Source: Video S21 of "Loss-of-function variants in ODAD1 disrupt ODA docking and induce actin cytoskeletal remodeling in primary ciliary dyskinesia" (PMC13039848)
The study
The authors study patients with primary ciliary dyskinesia who carry variants in ODAD1, a gene for a component of the complex that docks outer dynein arms onto the ciliary axoneme. They use nasal cells, air-liquid interface cultures and organoids grown from patients' nasal epithelial cells.

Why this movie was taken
It belongs to a set of apical-out airway organoids (apical, cilia-bearing surface facing outward) filmed with or without lentiviral delivery of wild-type ODAD1. This one is labelled c.-41-2A>C, a splice-site variant, with no lentivirus; its partner is the same variant plus lentivirus. Organoids were examined on day 14 of differentiation. It is a single-panel, label-free, high-speed video; the methods give DIC optics, a 60x oil objective, 37 °C and 255 frames per second. The file has 261 frames, about 1 s if each is one camera frame, but this is not confirmed and no clock is printed. Scale bar 20 µm. Which patient donated the cells is not stated.

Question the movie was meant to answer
Do the cilia on the surface of this variant organoid move, and if so, how?

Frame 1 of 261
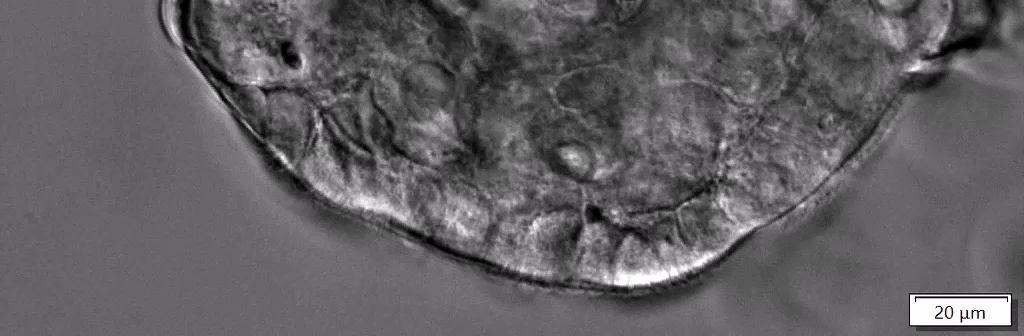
This organoid is a ball of nasal epithelium turned outward, so its multiciliated cells should carry their cilia on the surface facing the medium. Tall cells stand side by side along the lower rim, their lateral borders running inward from a smooth, continuous apical edge, while rounded cells or cavities lie deeper. Just outside that edge, a faint fringe a few micrometres deep along parts of the lower margin and right flank is probably cilia, though single shafts are hard to resolve.

In healthy airway cilia, outer dynein arms slide neighbouring doublet microtubules, and structural constraints turn that sliding into bending, typically around ten beats per second at 37 °C. ODAD1 belongs to the docking complex that fixes these arms to the doublets. The c.-41-2A>C change hits a splice acceptor in the 5′ untranslated region, so it probably lowers ODAD1 output without altering the coding sequence directly. In most other ODAD1-deficient patients, cilia lack outer arms and are largely immotile, with a few beating stiffly, although a leaky splice variant left slow but active beating [PMC8835943].

Without virus, this organoid shows what the variant cells do unaided. The epithelium looks intact, but one frame cannot tell still cilia from beating ones. The virus-treated partner gives a yardstick: its clearest cilia beat about once every five file frames. That would be an implausible 50 beats per second if each were one camera frame, so file frames are probably about 20 ms apart and this movie probably lasts some 5–6 s.

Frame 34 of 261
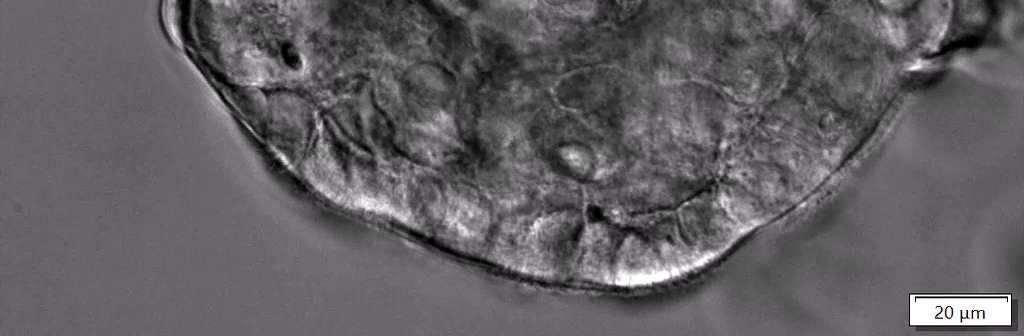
The cilia make no power-and-recovery stroke over this interval, which is long enough for about six beats of the cilia in the treated partner and probably lasts 0.6–0.8 s. The thin fringe outside the apical edge keeps its depth and lie along the lower rim and right flank. The organoid itself is not quite still: it turns as one body by about 0.2°, mostly in the first half of the interval, which carries the rim about a quarter of a micrometre along its own circumference. Cells, borders and fringe move together, so this slow, one-way turn is neither contraction nor a beat.

The stillness fits axonemes lacking most of their outer-arm drive, probably because too little ODAD1 leaves those arms undocked. Very small twitching from inner arms remains possible, as does motion in cilia outside the focal plane, which could also help to turn the organoid; a push from the medium would do the same.

A dark speck far from the organoid drifts away by nearly 3 µm, while a fainter, pale particle nearer the surface moves less than 1 µm. Movement this uneven gives little support for steady ciliary flow.

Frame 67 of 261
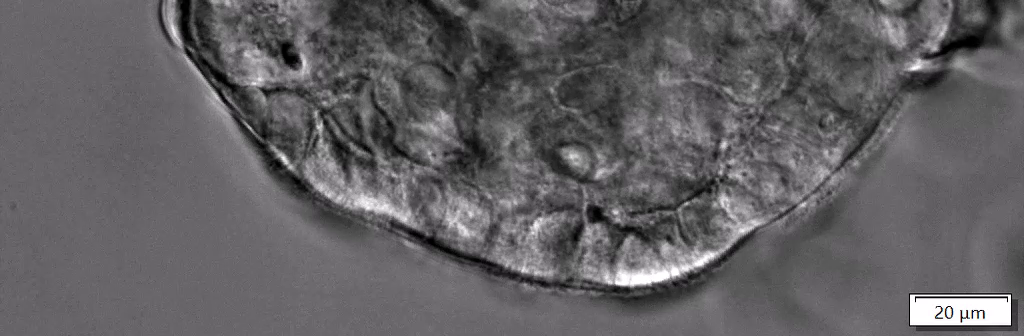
The cilia remain still through a second stretch as long as the first, so the two intervals together cover about thirteen beats at the treated partner's pace, probably a little over 1.3 s. On the right flank, the beaded fringe outside the apical edge keeps its depth and lie throughout, with no sweep out and back. A normal stroke should displace the tips by several micrometres, so this is unlikely to be a pause between beats; twitching too small to resolve is still possible.

The persistent fringe suggests that cilia were built but are poorly powered, which fits loss of outer-arm docking, although arms and ODAD1 cannot be seen here. The organoid's turning has stopped, and the cells beneath hold their shape and position. The distant speck moves one to two micrometres farther away, while the pale particle nearer the surface stays in place. With no matching ciliary stroke, passive drift in the medium is a simpler explanation than cilia-driven flow.

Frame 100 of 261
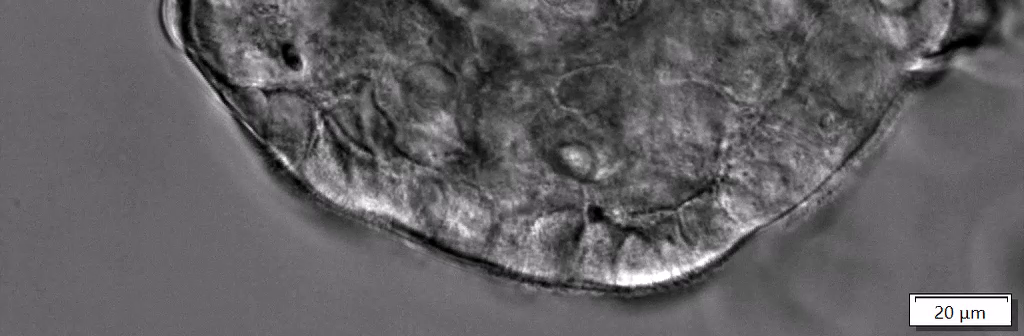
The cilia still show no effective beat, after a span that would hold nearly twenty beats at the treated partner's pace, probably about 2 s. The fringe on the right flank keeps its depth and lie throughout instead of sweeping out and back, so stiff or nearly immotile cilia are a better reading than a beat that happened to be sampled at the same phase. This still fits weak outer-arm drive, without showing which arms are missing or excluding very small twitches.

Late in the interval the whole organoid turns again, by a little over 0.1°, in the same direction as before. The tall cells, their lateral borders and the apical edge travel together by about 0.2 µm along the rim, while fine cytoplasmic grain varies no more than expected from noise or slight granule jitter. Such a start-stop turn has no beat rhythm and could come from a push by the medium or from unseen cilia.

The distant speck stops moving away and ends just under a micrometre back toward the organoid. That reversal weakens the case for steady cilia-driven flow and suggests Brownian motion or unsteady drift.

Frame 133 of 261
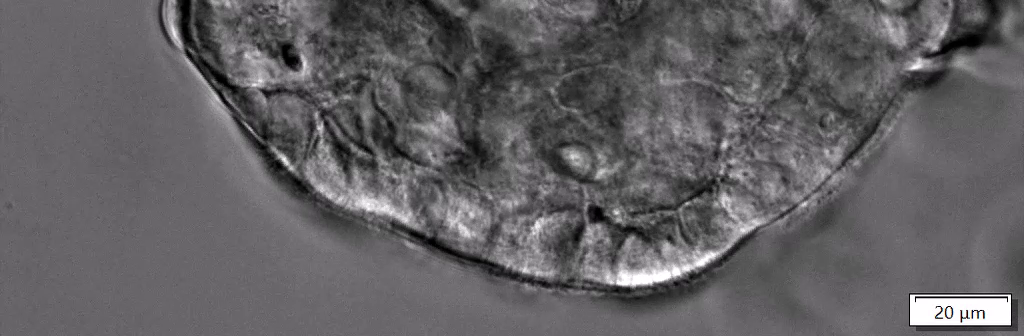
The cilia on the right flank still make no resolvable stroke, and the observation now spans about twenty-six beats at the treated partner's pace, probably near 3 s. Their fringe keeps its depth and lie while only its fine beading flickers, so immotile or barely twitching cilia remain the best reading. The tall cells beneath stay almost in place, because the organoid's turning has paused for most of this interval. All this still fits poor outer-arm drive from undocked dynein.

The distant speck resumes moving away from the organoid, by about one and a half micrometres, mostly early in the interval before it nearly stalls. Drift with Brownian jitter therefore fits better than jitter alone. Convection could cause that drift, and so could cilia outside this focal plane, but the speck moves while the organoid is nearly at rest, so the two motions do not keep step. The blurred shading beyond the right flank wavers without a clear net direction, and its source is too defocused to identify.

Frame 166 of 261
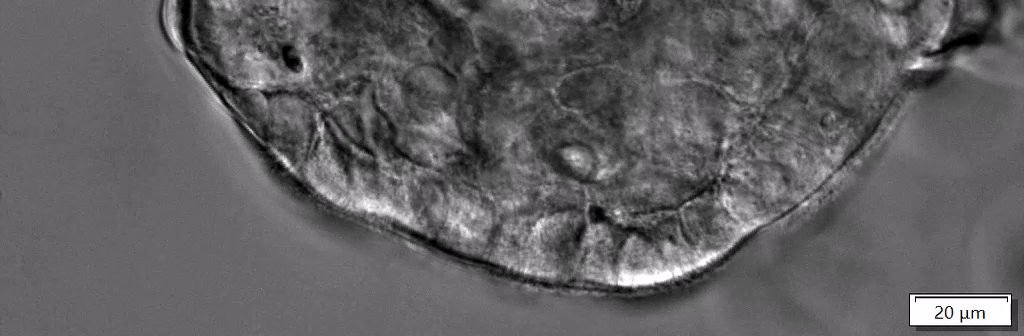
The cilia again deliver no resolvable stroke, so the epithelium has now gone without one for a span of about thirty-two beats at the treated partner's pace, probably 3–4 s. The right-flank fringe keeps its depth and lie relative to the apical edge. Coordinated beating is now very unlikely in the cilia in focus, consistent with axonemes that lack most outer-arm drive, although twitches below the resolution here remain possible.

The organoid meanwhile turns as one body through more than 0.2°, carrying the rim about 0.3 µm along its circumference in the same direction as its earlier turns. Tall cells, lateral borders and the rounded body above them keep their arrangement, and the cytoplasmic grain flickers in place within them. That argues against contraction or strong granule transport and makes this a rotation of the whole tissue.

The distant speck drifts another 2–3 µm, now along the organoid's flank as well as away from it, and reaches the limit of view. It passes the flank in the opposite direction to the turning surface, as fluid pushed by unseen cilia might. The pale particle nearer the surface shifts only about 1 µm, mainly outward, so one distant speck cannot establish such flow.

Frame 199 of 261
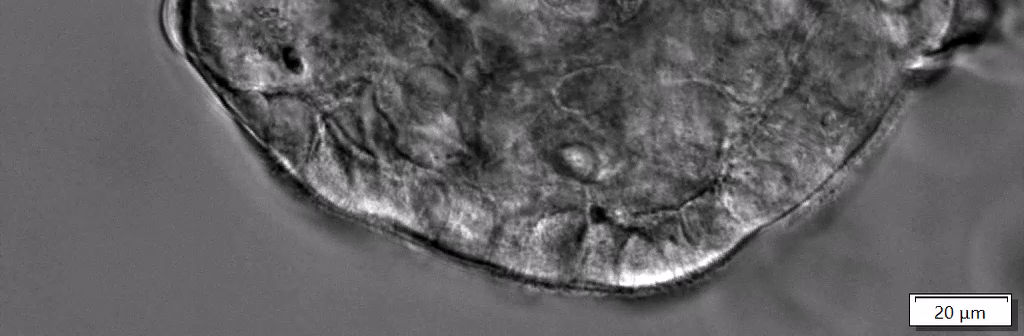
The cilia still make no resolvable stroke, which extends the quiet period to nearly forty beats at the treated partner's pace, probably 4–5 s. The right-flank fringe keeps its depth and lie. The organoid goes on turning by about another 0.2°, and on the opposite lower flank the apical edge and the narrow gaps between neighbouring cells slide together by about 0.3 µm. The cells do not deform and the movement does not swing back, so nothing suggests beating cilia rhythmically tugging at the surface. Healthy nasal spheroids can be spun by their own cilia [PMC5364668], but this slow turn comes without any visible beat, and a push from the medium is enough to explain it.

Failed outer-arm docking remains the likely cause of the stillness, but stillness alone does not identify it. Immature cilia or energy-starved cells could also look immobile, and the intact cell borders argue only weakly against poor health. The lentivirus-treated partner is the better test, and in its movie cilia sweep back and forth along parts of the surface, which points to the gene. Here the drifting speck is no longer in view, and the pale particle nearer the surface moves about a micrometre back toward the organoid, so it traces no steady ciliary flow.

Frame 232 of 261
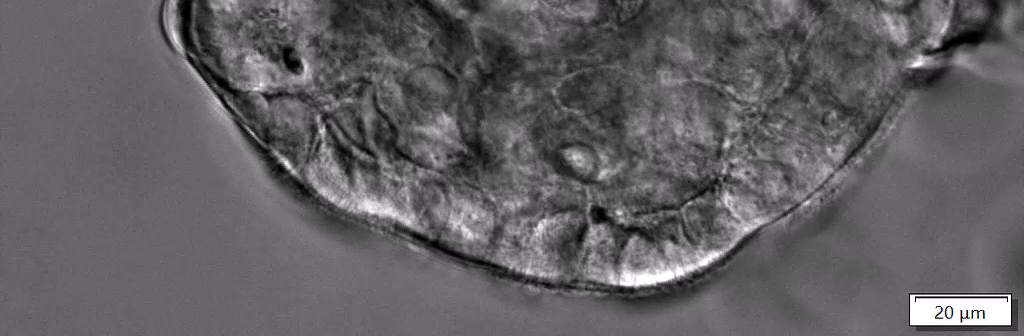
The cilia still show no resolvable stroke, bringing the quiet period to about forty-five beats at the treated partner's pace, probably around 5 s. The right-flank fringe keeps its depth and lie, and its beading changes no more than the flicker between neighbouring frames. The organoid turns by a further 0.1° or so and then comes to rest about a third of the way through the interval, while the tall cells keep their borders and apical edge. The defocused shading beyond the flank shifts only faintly, too weakly to indicate flow.

The fringe is only about 3–4 µm deep here, whereas mature human airway cilia are usually 6–7 µm long. The shafts may lean or be foreshortened, or they may be short and still growing. A shallow fringe does not rule out cilia, because the beating fringe of the treated partner is about as deep, at roughly 4 µm. Cilia are therefore the likely identity of these projections, but some could be microvilli, which do not beat; the stillness reports on dynein only where they are cilia, which this label-free view cannot settle.

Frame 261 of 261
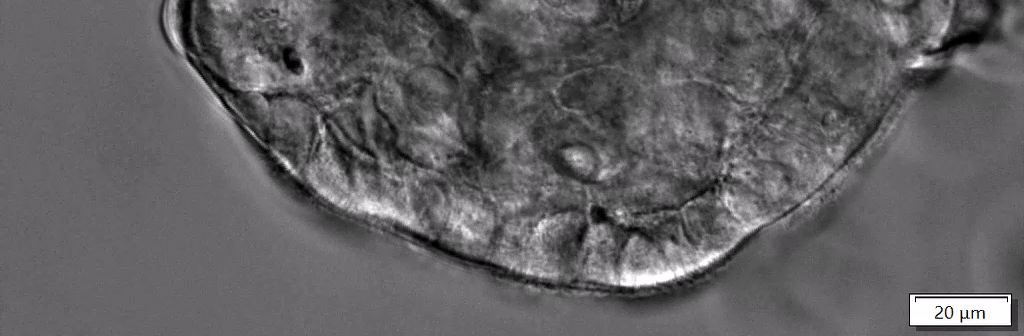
The surface projections finish the recording without a resolvable stroke, so the quiet period reaches about fifty beats at the treated partner's pace, probably 5–6 s. On the lower right flank, the short, comb-like fringe against the apical edge keeps its depth and lie. The organoid has stopped turning, and the tall cells keep their apical edge, lateral borders and dark intercellular gap while their grain only flickers. The defocused shading beyond the flank shifts slightly, with no matching movement at the surface.

For this organoid, the answer is therefore no visible beating in the focal plane. A regular sway of the right-flank fringe by even 0.1–0.2 µm should have stood out, so any rhythmic residual motion there must be very small; irregular twitches could still be missed. If the projections are cilia, the best reading remains that too little ODAD1 leaves outer arms undocked and the axonemes underpowered. Sparse or immature ciliation could look the same. Visible beating in the lentivirus-treated partner supports the gene explanation, while staining for axonemes and outer-arm dynein would test the proposed mechanism.

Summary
In airway cilia, outer dynein arms provide much of the force that bends the axoneme, and the ODAD1-containing docking complex anchors those arms to the doublets. This variant organoid, without virus, kept an intact outer epithelium of tall cells, but its surface projections made no resolvable stroke from frame 1 to frame 261. In the virus-treated partner, the clearest cilia beat about once every five file frames, so this movie is long enough for some fifty such beats. It probably lasts 5–6 s rather than 1 s, because 50 beats per second would be implausible for airway cilia.

The projections were still, but the organoid was not. It turned as one body by about 0.9°, in bursts near frames 5–20 and 88–100 and from about 131 to 210, carrying the rim a little over 1 µm along its circumference. This one-way, start-stop turn is unlike a beat. A distant speck drifted away irregularly until it left view after about frame 166, while a particle nearer the surface wandered about 1–3 µm and came partly back, so no steady flow is evident. Weak outer-arm drive is the probable explanation for the stillness, but dynein and ODAD1 were not visible.

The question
The surface projections in focus do not visibly beat: once the organoid's turning is allowed for, the right-flank fringe and lower rim show no sweep and no rhythm. A regular sway of 0.1–0.2 µm in the right-flank fringe should have been noticeable. In the treated partner, parts of the surface fringe and an inner patch beat clearly, so the contrast supports ODAD1 loss as the cause. A film of the same variant in air-liquid culture, without virus, also shows no clear beat rhythm, whereas the control culture beats at about 8–9 Hz. The movie answers the question partly. The projections are probably, but not provably, cilia; small irregular twitches could be missed; and most of the surface is out of view or focus. One organoid per condition cannot exclude immature or sparse ciliation here.

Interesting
First, the whole organoid turns by about 0.9°. Healthy nasal spheroids can be spun by their cilia [PMC5364668], so weakly motile cilia elsewhere are possible. However, an untreated organoid with the other variant turned by about 1.8° and the beating partner hardly turned, so flow of the medium or settling is simpler. I am sure of the turn and unsure of its cause. Longer recordings with tracer beads, with and without a dynein inhibitor, could separate these.

Second, the fringe is shallow, about 3–4 µm, and uneven along the surface. It could mean short or leaning cilia, patchy ciliation or microvilli. The partner's beating fringe is about as deep, which favours cilia. My confidence is good for the depth and moderate for identity. Acetylated-tubulin staining and electron microscopy, compared with control organoids on the same day, would test this.

Third, rounded bodies or cavities lie beneath the tall cells, and one has a bright centre. They could be internal lumens, vacuoles or dying cells. Their presence is clear, but their identity is not. Confocal stacks stained for ZO-1, MUC5AC and cleaved caspase-3 would help distinguish them.

